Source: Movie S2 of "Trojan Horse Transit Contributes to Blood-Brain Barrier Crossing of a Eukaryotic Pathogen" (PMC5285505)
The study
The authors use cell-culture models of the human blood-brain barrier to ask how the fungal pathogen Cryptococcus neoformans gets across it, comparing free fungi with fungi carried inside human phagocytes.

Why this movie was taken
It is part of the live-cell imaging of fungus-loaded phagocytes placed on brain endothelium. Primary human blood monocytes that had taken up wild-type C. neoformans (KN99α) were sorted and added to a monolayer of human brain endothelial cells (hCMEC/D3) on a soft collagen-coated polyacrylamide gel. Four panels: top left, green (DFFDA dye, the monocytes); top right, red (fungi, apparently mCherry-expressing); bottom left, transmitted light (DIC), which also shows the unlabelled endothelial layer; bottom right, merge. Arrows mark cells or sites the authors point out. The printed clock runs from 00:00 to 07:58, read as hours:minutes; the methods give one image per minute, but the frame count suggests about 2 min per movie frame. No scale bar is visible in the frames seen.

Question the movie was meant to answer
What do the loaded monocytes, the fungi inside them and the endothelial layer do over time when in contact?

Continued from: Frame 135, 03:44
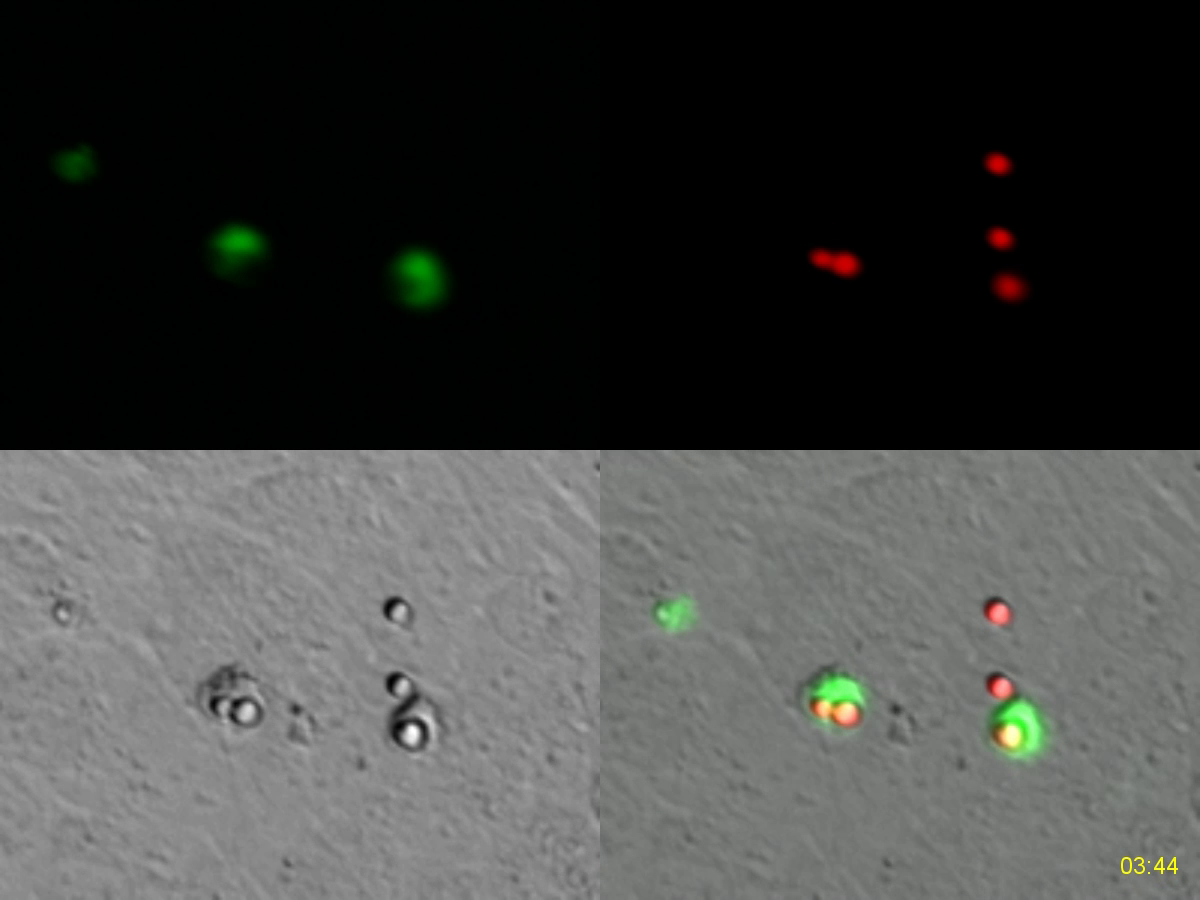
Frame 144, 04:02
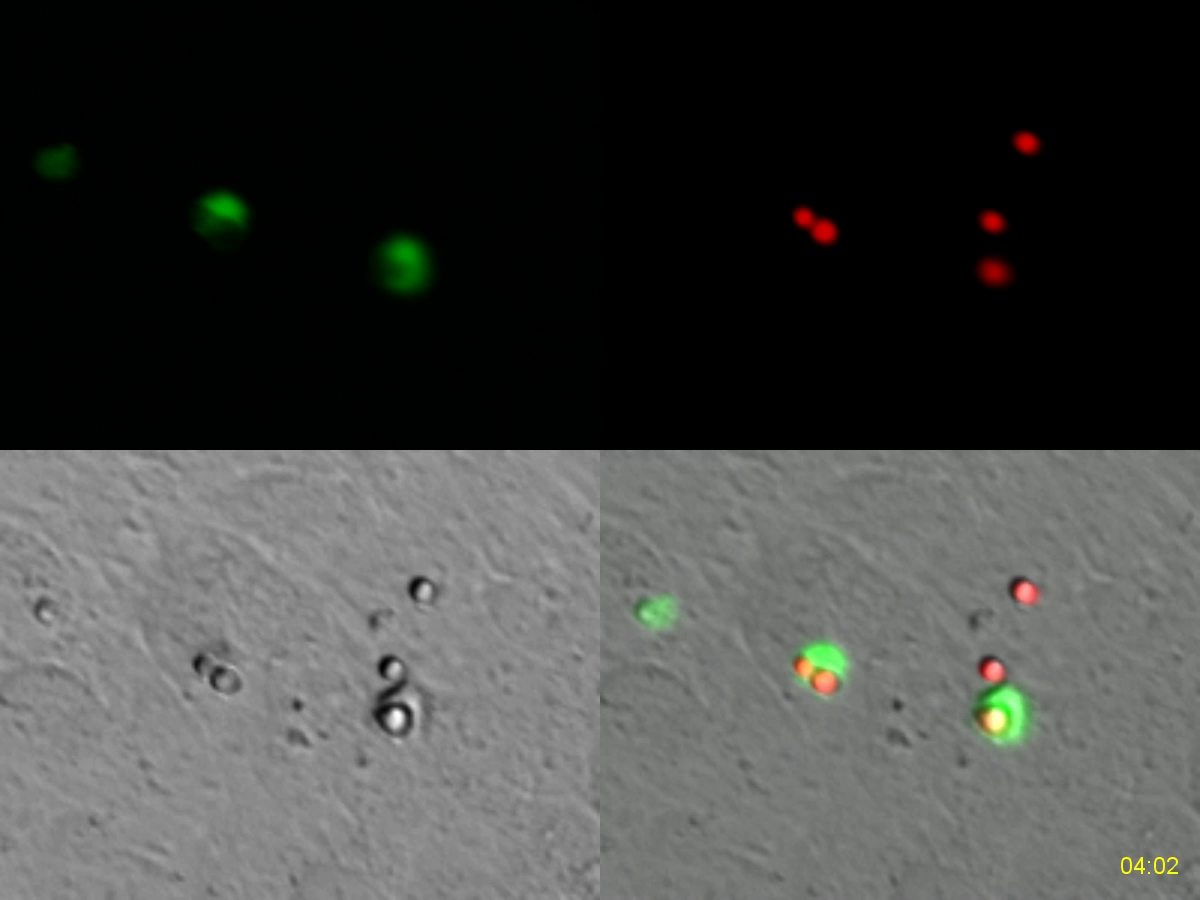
The arrowed monocyte may now be crossing into or under the endothelium with both fungi aboard. Until 03:52 it barely moves and still has a rim in DIC. The rim shrinks by 03:56 and has gone by 04:00, leaving mainly two dark-ringed fungi in DIC, while DFFDA stays bright and compact. Lysis should lose the dye, and flattening on top should widen its footprint. The rounded monocyte stays crisp, so a general focus shift is unlikely. A change in depth fits best, but proof needs a side view. My 03:44 dismissal of the ragged fringe as ruffling may have been hasty: it could have been early penetration.

The cell moves over half a diameter, mostly after 03:56, as the rim vanishes. Its fungi realign but stay joined at the dye-poor edge, with no expulsion.

The rounded monocyte and its attached yeast move together by about a third of a diameter, without uptake. The other free yeast breaks loose after 03:52 on a different heading. No endothelial gap is visible.

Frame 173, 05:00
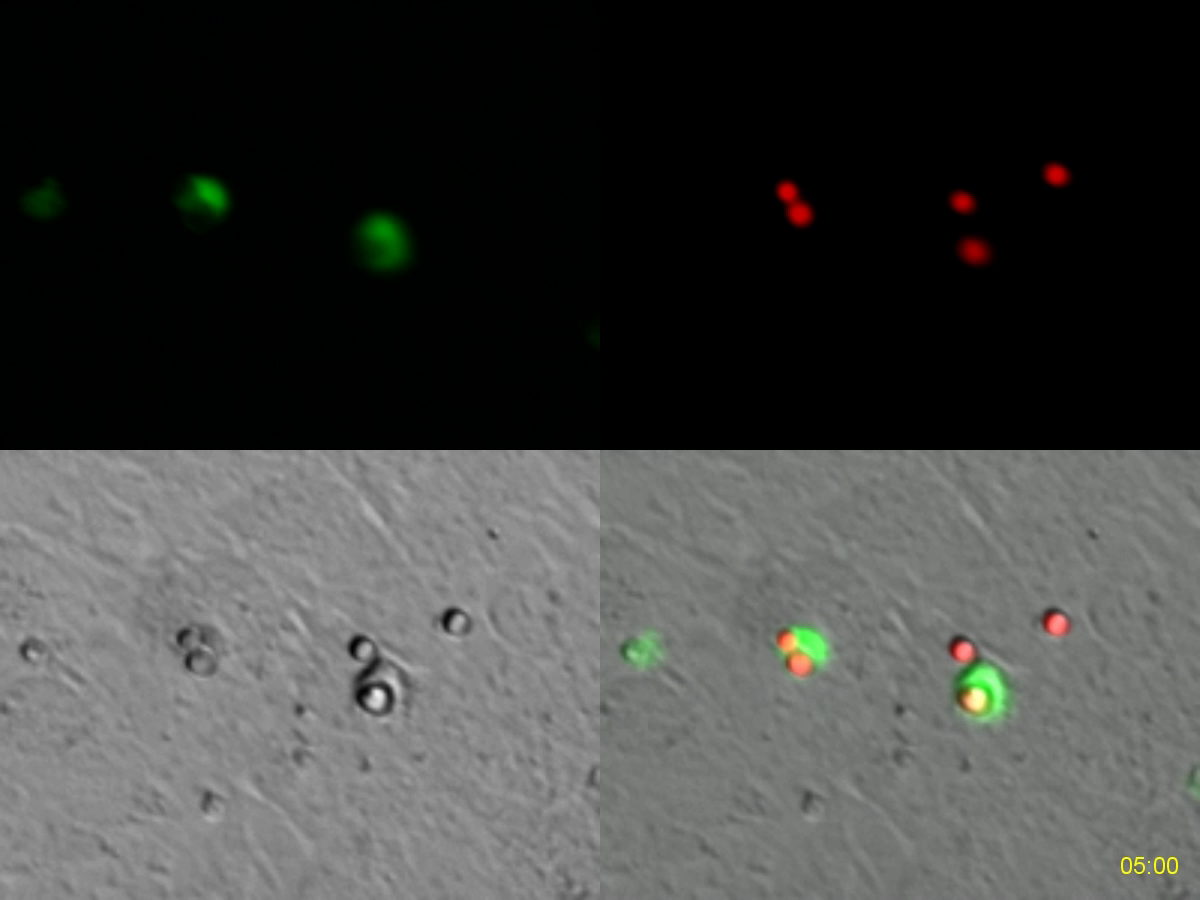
The arrowed monocyte now stays sunk into or under the endothelium, so it has probably crossed with both fungi. A rounded outline returns around them by 04:12, then weakens into a faint granular body by 05:00, but the bright DIC relief the cell had on top does not come back. The bright centres of its fungi, strong until 03:50, fade almost completely, while the rounded monocyte's yeast keeps most of its own and the free yeasts dim only partly. DFFDA in the arrowed cell alone also brightens by about a quarter by 04:14 as its footprint shrinks by a tenth, as expected if it drops toward the focal plane. In other work, neutrophils likewise turn from bright to dark in phase contrast once beneath endothelium (PMC3634075). Only a side view could prove its depth. Retained DFFDA rules against lysis.

The cell moves about half a diameter, largely after 04:50, so it still migrates. The rounded monocyte shifts similarly but mostly before 04:22, and the small cell and detached yeast take other headings. The joined fungi turn by about 20–25° with the brightest DFFDA region, suggesting that the whole cell rotates around its cargo.

The rounded monocyte's attached yeast swings slightly without uptake. A faint DFFDA-positive cell edges into view. No expulsion or endothelial gap is evident.

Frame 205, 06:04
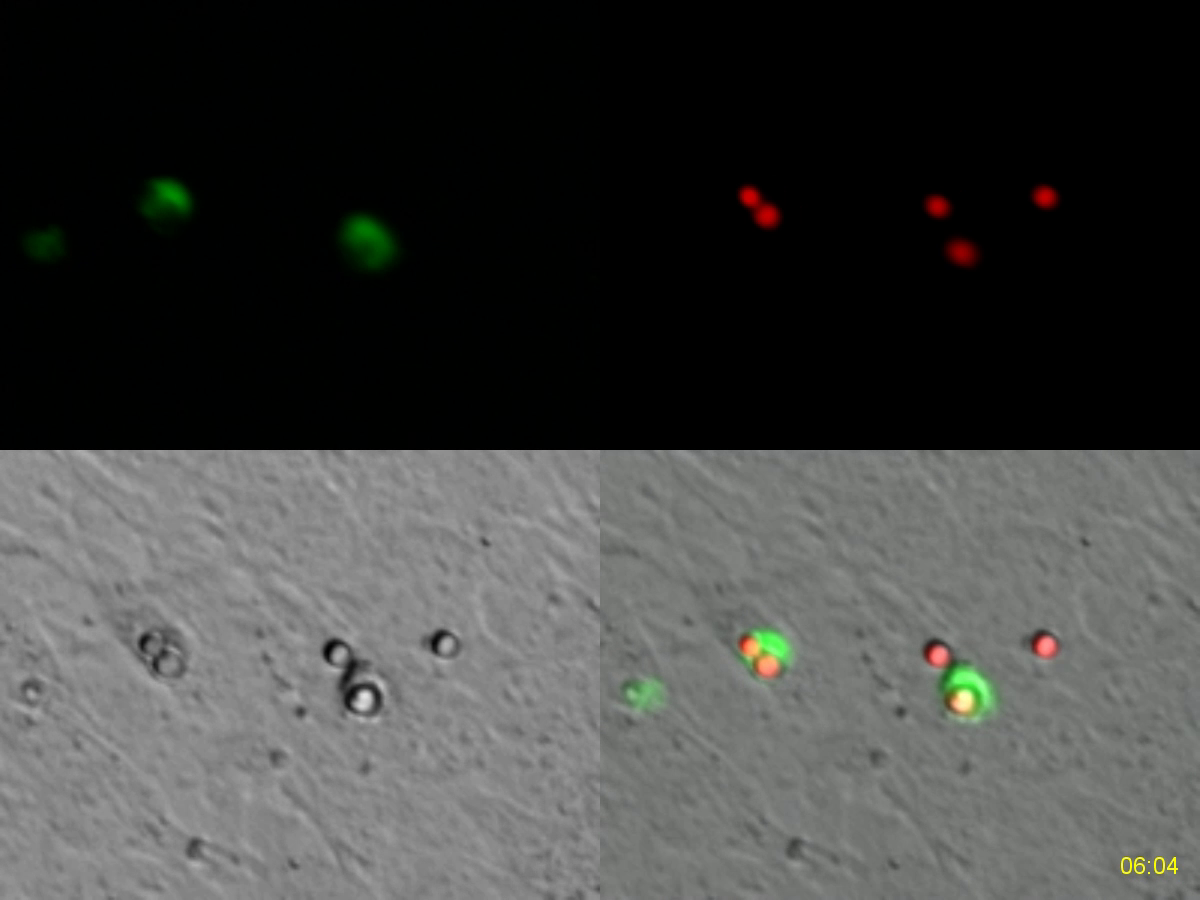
The arrowed monocyte keeps migrating with both fungi aboard while remaining at the low level it reached around 04:00, probably beneath or within the endothelium. It travels steadily by about two-thirds of its diameter. An oval, low-relief outline surrounds the fungi in DIC, with a granular fringe on the advancing side, and the fungi's centres stay as dull as at 05:00. This fits a flattened cell crawling on a thin, probably actin-rich front along the gel under the monolayer, although flattening on top cannot be excluded without a side view. The fungi turn only slightly and stay joined; retained DFFDA argues against lysis.

The small DFFDA-labelled cell moves almost at right angles, by nearly a body width, mostly before 05:42. An unlabelled body and the free yeast partly share that heading, so flow may contribute. Endothelial ridges also fade and rearrange over this hour, so my calling the layer fixed was too strict: endothelial cells may be creeping and carrying attached bodies.

The rounded monocyte shifts less and keeps its bright DIC relief on top of the layer, while its attached yeast swings further around it without uptake. No expulsion or endothelial gap is evident.

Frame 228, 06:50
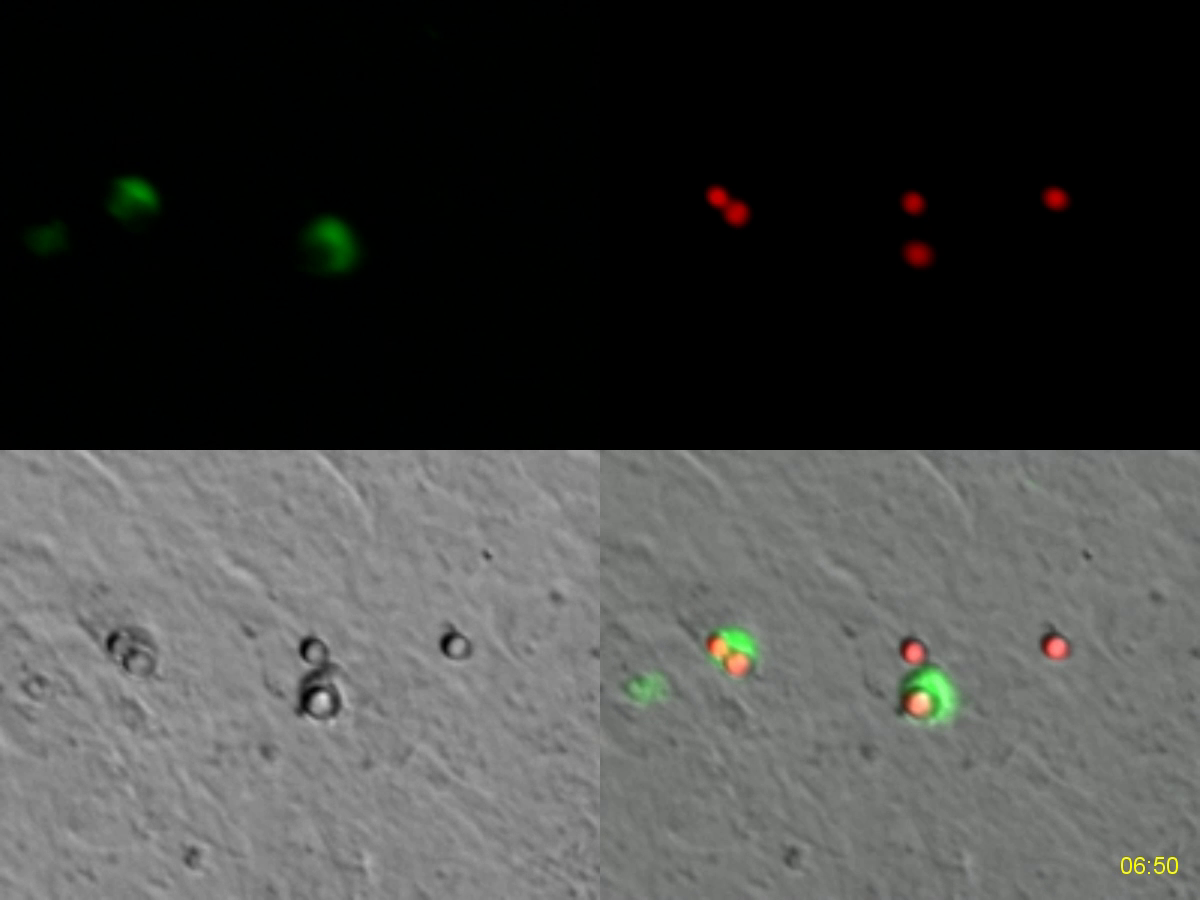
The two loaded monocytes are probably both crawling now, still with their fungi, but at different levels. The arrowed monocyte advances steadily by about two-thirds of its diameter and keeps the low, dull DIC look it has had since about 04:20, as expected of a cell moving beneath or within the endothelium. A lacy unlabelled body, perhaps a shed endothelial ghost, passes beside it around 06:28 without disturbing its pace; a cell sheltered under the layer, or one firmly attached to it, would behave this way.

The rounded monocyte covers a similar distance, roughly half of it after 06:42. The detached yeast moves the opposite way until 06:42 and the small DFFDA-labelled cell barely shifts, so no single current accounts for both advances. From about 06:42 the bright DIC centre of its yeast begins to dim and a faint ragged membrane edge appears on its trailing flank, so its contact with the endothelium may be changing too. The yeast sits toward the advancing side and DFFDA forms a crescent behind it, probably because the phagosome displaces cytoplasm. Its attached yeast swings back and forth, still outside.

No new bud is evident on either monocyte's cargo, so fungal growth inside them may be restrained. Endothelial ridges rearrange further, but no gap or expulsion is evident.

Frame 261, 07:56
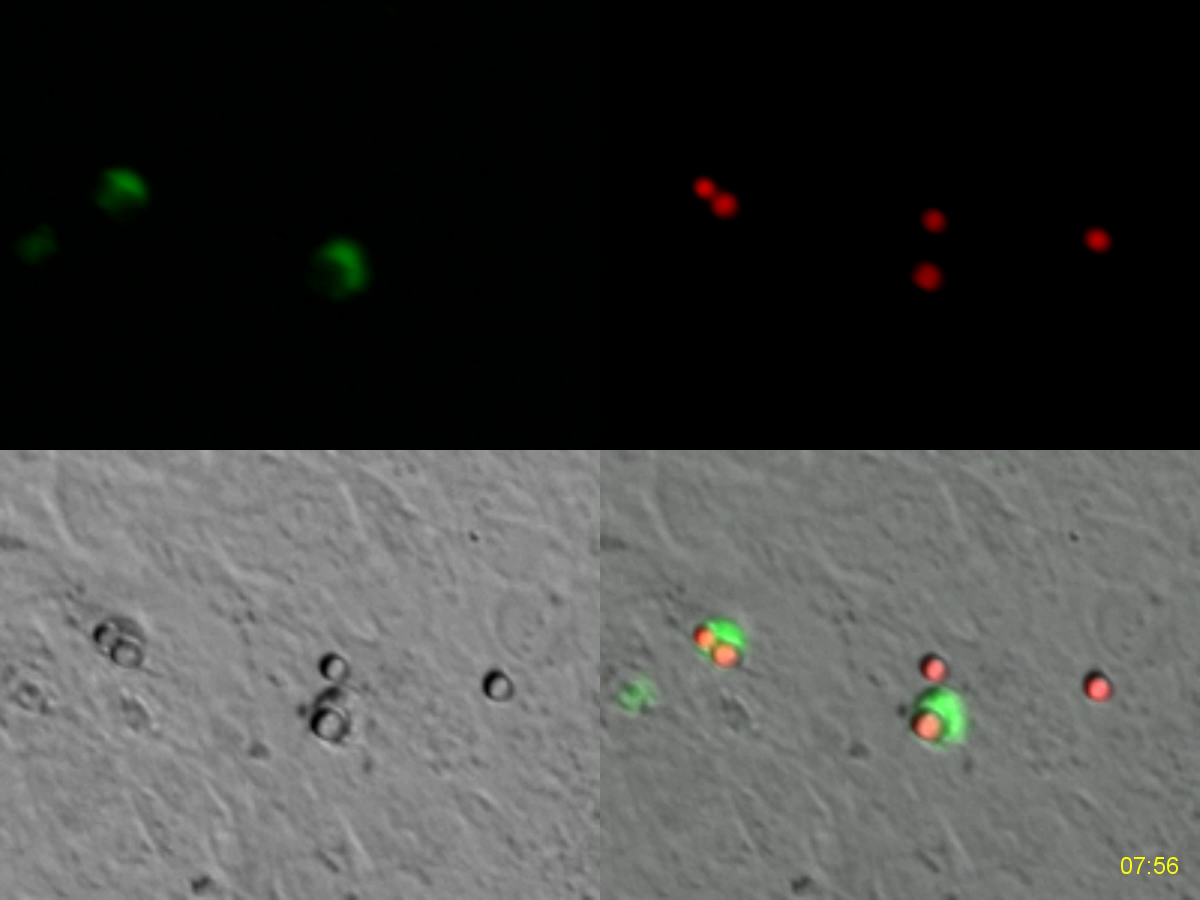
The rounded monocyte may now be starting into the endothelium. The bright DIC centre of its yeast fades by more than half by about 07:08 and stays dull, and a pale, ragged skirt of membrane spreads around the cell. The free yeasts, already dull, show no comparable drop, so focus alone is a poor explanation. The arrowed monocyte changed in a similar way before and during its probable entry. Here the cell's outline persists, so entry is incomplete at most.

The cell carries its yeast onward by about a third of its diameter until about 07:04, lingers, then after 07:22 turns back and retraces some three-quarters of a diameter. The detached yeast moves a full monocyte diameter on a different heading, mostly before 07:24, then almost stops, and the small DFFDA-labelled cell barely shifts, so one shared current cannot explain this path. The arrowed monocyte creeps only a quarter of its diameter, its fungi joined and still dull, so it stays at its low level.

The attached yeast follows the rounded cell through its turn, swinging but never entering. That supports tethering, after some six hours without uptake.

The free and attached yeasts show no clear new buds either, so my suggestion that monocytes restrain fungal growth lacks support; culture conditions could limit it.

Endothelial ridges keep shifting, but no gap is visible. Both remaining hosts retain DFFDA and fungi, with no expulsion.

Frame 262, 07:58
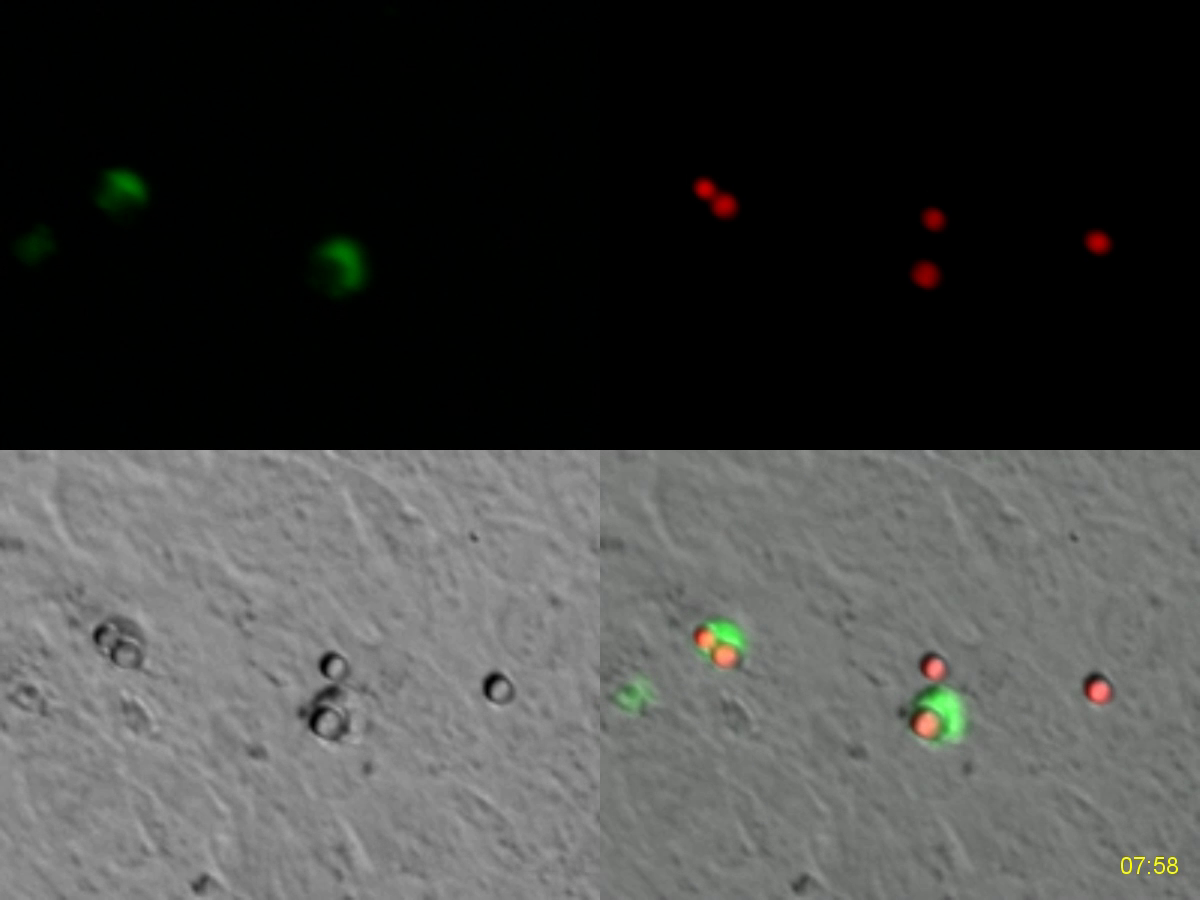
The system barely changes in these last two minutes: both remaining monocytes keep their DFFDA and their fungi, and every shift is too small to count as migration. The rounded monocyte's return movement has at least paused, its yeast is still dull in DIC, and its attached yeast is still outside. The arrowed monocyte ends the movie as a flat, low-relief outline around its joined fungi, without the bright relief it had on top of the monolayer.

Across the endothelium, fine relief softens, and a round contour near the detached yeast, perhaps a nucleus, fades. This is rather quick for cell rearrangement and fits a small focus shift, so some of the ridge changes I attributed to creeping endothelial cells may have been focal too.

Over eight hours, these monocytes can carry fungi along the endothelium without visible lysis or expulsion, and one of them probably takes its cargo into or under the layer around 04:00 and stays there. A side view would be needed to prove it.

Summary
Human monocytes carrying *Cryptococcus* can adhere to brain endothelium, extend protrusions, move with fungal cargo in their phagosomes and probably take it through the layer. Here they began compact, and several formed faint DFFDA-filled lobes by 00:08–00:14. The dumbbell-shaped cell lost its lobe and rounded up by about 01:14. The touching pair pivoted and travelled out of view by 03:02, with fungi inside while visible.

Over eight hours the arrowed monocyte travelled about five diameters and the rounded one more than three, probably by crawling with some drift. The arrowed monocyte grew ragged at its edge from 03:34, after the authors' arrows. Its bright DIC relief went between 03:52 and 04:20 and never returned, though a dull outline did, while its DFFDA briefly brightened. It then crawled on with its fungi. The rounded monocyte kept its relief until about 06:42, when its yeast began to dull in the same way. From 01:58 a free yeast stayed against it without uptake. Both remaining hosts kept DFFDA, arguing against lysis. The endothelium rearranged slightly but opened no visible gap.

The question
The movie answers much of it. It clearly shows loaded monocytes carrying their fungi over the endothelium: compare 00:00, 01:58 and 07:58, where the arrowed cell's joined fungi turn but stay with it. No expulsion, host lysis or transfer between cells is visible, and no clear new bud appears. The endothelium shows no obvious gap, though DIC cannot report its junctions.

Crossing by the arrowed monocyte is probable: membrane activity, then a lasting loss of relief that nearby cells did not share at the time. In a companion movie that the authors describe as traversal, the loaded cell's fungi dull in a similar way, and in other work neutrophils turn dark in phase contrast once beneath endothelium (PMC3634075). Without depth information, lodging within the layer or flattening tightly against it is not excluded. Three monocytes left the field in the first hours, so their fates are unknown.

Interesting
1. The arrowed monocyte explored the surface for more than three hours before its probable entry, which took under an hour from first membrane activity, and two joined fungi did not stop it. The rounded monocyte may have been starting the same process when the movie ended. Confidence is moderate for the first and low for the second. Confocal z-stacks with labelled VE-cadherin and monocyte membrane would show depth and junction opening.

2. A free yeast stayed against a loaded monocyte for six hours, following its turn, without being engulfed. Persistent contact is clear; tethering is likely. Capsule might block uptake, or the loaded cell might be a poor phagocyte. Acapsular yeast, anti-capsule antibody or complement, and unloaded monocytes would separate these.

3. The arrowed and rounded monocytes share nearly the same net heading, although their steps often differed and the small DFFDA-labelled cell went elsewhere. Weak flow, endothelial alignment or a chemical cue could bias their travel. The shared heading is clear, its cause unknown. Tracking many cells alongside inert beads and dead monocytes, with flow reversed and actin inhibited, would distinguish drift from guided crawling.

